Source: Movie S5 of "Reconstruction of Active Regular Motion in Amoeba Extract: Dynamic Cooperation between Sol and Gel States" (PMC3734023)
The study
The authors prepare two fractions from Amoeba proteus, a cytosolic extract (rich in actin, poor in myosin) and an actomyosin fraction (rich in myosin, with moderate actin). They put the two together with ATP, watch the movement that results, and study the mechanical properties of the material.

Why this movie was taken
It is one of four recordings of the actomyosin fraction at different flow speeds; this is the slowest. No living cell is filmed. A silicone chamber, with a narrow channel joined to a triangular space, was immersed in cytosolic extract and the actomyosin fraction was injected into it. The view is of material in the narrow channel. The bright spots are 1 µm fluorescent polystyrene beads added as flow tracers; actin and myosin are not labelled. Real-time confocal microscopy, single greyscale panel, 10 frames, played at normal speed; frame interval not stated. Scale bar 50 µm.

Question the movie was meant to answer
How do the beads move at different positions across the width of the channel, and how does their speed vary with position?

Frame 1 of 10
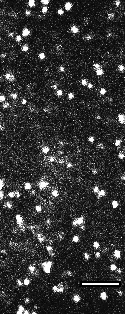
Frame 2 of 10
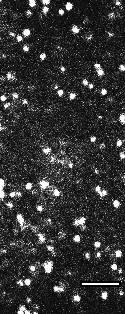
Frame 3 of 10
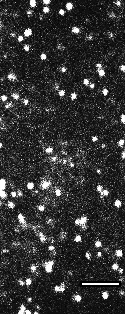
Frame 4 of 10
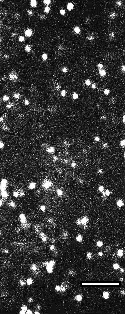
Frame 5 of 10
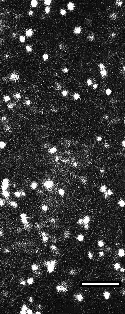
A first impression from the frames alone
Core accelerates while the outer layers hold a constant speed, so shear localises within the clip. Seen: mid-channel beads go from about 2 µm per frame to about 3.5-4 µm. Beads partway out gain speed more weakly, and beads near either margin keep about 1 µm per frame. Uneven frame timing would scale every layer together, so it is excluded. Advection into a faster stretch is too weak: beads downstream travel only about 5% farther per 100 µm over the whole clip, and a bead moving about 25 µm through that gradient should gain roughly 0.1-0.2 µm per frame, against about 1.5 or more seen. Inference: the speed-up is temporal. A simple viscous fluid under rising pressure should speed up in proportion everywhere, so the core is probably yielding, shear-thinning or solating, perhaps under a rising drive. Flux in this plane also rises, so supply must rise or material must be redistributed from other depths. The slowest recording may therefore be a transient on the way to faster flow and not a steady state.

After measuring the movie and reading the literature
Four "different-speed" clips look like one accelerating flow
In an amoeba-extract gel flowing down a channel, the middle speeds up by about 40-50% within one ten-frame clip while the edges do not, and matching bead patterns indicate that this "slowest" clip and the three faster ones are successive moments of a single accelerating run rather than four separate steady flows.

A myosin-rich gel from Amoeba proteus flows along a channel, drawn by bulging at one end. Its cause of acceleration is untested here: pressure was not measured and there is no Newtonian or ATP-free control.

What is seen is clear. Between 84 and 381 µm across the field, 37 of 38 tracked beads speed up; in the outer 42 µm on each side, 1 of 14 does, and the rest slow slightly. The core rises from about 2.2 to 3.2 µm per frame while the margins stay near 1, and band correlation agrees. Regression shows the gain is in time, not along the channel. Timing errors cannot accelerate one layer and slow another. The flanks gain the same fraction as the core, so the real division is margin versus interior.

The first reader's interpretation is partly supported. One common scale factor is rejected, but a constant-speed margin plus a rescaled core fits as well as a changing shape. S5 alone therefore does not prove yielding; a viscous core between gel walls under rising pressure would look similar.

The strongest new evidence is continuity between movies. At all three joins, bead patterns in the last frame of one clip reappear in the first frame of the next, and 6 of 6 margin matches beat every one of 15 decoys (pictures). At S5-S6, margins moved about 8 µm and the core 45 µm, both implying about ten missing frames. The later joins are weaker: one narrow win, two non-significant bead-only tests, and no core match. The four clips thus appear to be windows of one run. Across it the core goes from about 2.3 to 21 µm per frame and the margins from about 1 to 2, though S7 itself barely accelerates. At an inferred 15 frames per second, peak shear climbs from 0.30 to 0.43 per second within S5, then to 0.7, 2 and 5; the paper's breaking threshold is about 0.5. The guess that S5 is a transient towards faster flow is supported.

The paper already reports shear banding and shear-broken links, and its Fig S6 orders the states by pressure. I found no statement that S5 accelerates or that the clips are consecutive. Strain localisation growing as a gel runs away to failure is known from models, so this is a new case of a known kind. For these clips, speed, elapsed time and accumulated strain are confounded, and they count as one run (n=1), not four independent steady states.

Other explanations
1. Viscous core between pre-existing, constantly creeping wall layers under rising pressure: fits S5 equally well. It does not by itself predict the sharpening boundary in S6-S8. About 0.4 for S5.
2. Uneven frame interval: excluded; 13 of 14 margin beads slow while 37 of 38 inner beads speed up.
3. Faster stretch downstream: excluded as the main cause in the core. Slight convergence to the midline exists (vertical drift about +0.1/-0.3 µm/frame).
4. Stage drift: could supply part of the 1 µm/frame margin motion; it cannot accelerate only the core.
5. Focus shift to a faster depth: unlikely, since the same beads were followed and each sped up; depth was not measured.
6. Jolt in S6 frames 3-4 (+3.3 µm top margin, +1.2 bottom, about +1.4 core): real, unexplained, and outside S5.
7. Chance match between clips: 6 of 6 matches beat all decoys, but bead-only tests were weaker for S6-S7 and S7-S8. About 0.08 that a later link is wrong.

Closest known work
Nearest: PMC3734023 (opened), the source. Same data and shear-banding claim; differs in treating S5 as Poiseuille and giving no time course.
PMC10933735 (opened, passages): model of gels under stress in which shear rate rises dramatically before failure and strain localisation grows as the material yields. Same kind of runaway; differs in being simulation at imposed stress, with no actomyosin channel flow.
PMC10422620 (opened, passages): simulated transient shear bands at start-up in entangled polymers; imposed shear, and the bands dissipate.
PMC13640693 (opened, passages): F-actin gel in Xenopus extract fluidized locally by Aurora B kinase, not by shear.
PMC6432445 (search abstract only): F-actin under large shear.
Ref 26 (F-actin shear banding) was not found and not read.
Left as new: the core-only time course in S5 and the continuity of the four clips.

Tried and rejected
Single scale factor (AIC worse by 14) and uniform offset (worse by 44), a check. Downstream gradient. Steady parabola: R2 0.85-0.94; a bell fits better early and late. Shape change within S5: half-width 74 to 118 µm (gain 11-62), but not separable from plain rescaling in the model comparison. Reversed clip order gives matches only with negative shifts, consistent with forward order. Core linking at S6-S7 and S7-S8 failed (r 0.27 and 0.39, at decoy level), as expected because those beads have left the field. First band script stopped on an unsupported argument; replaced by a check.

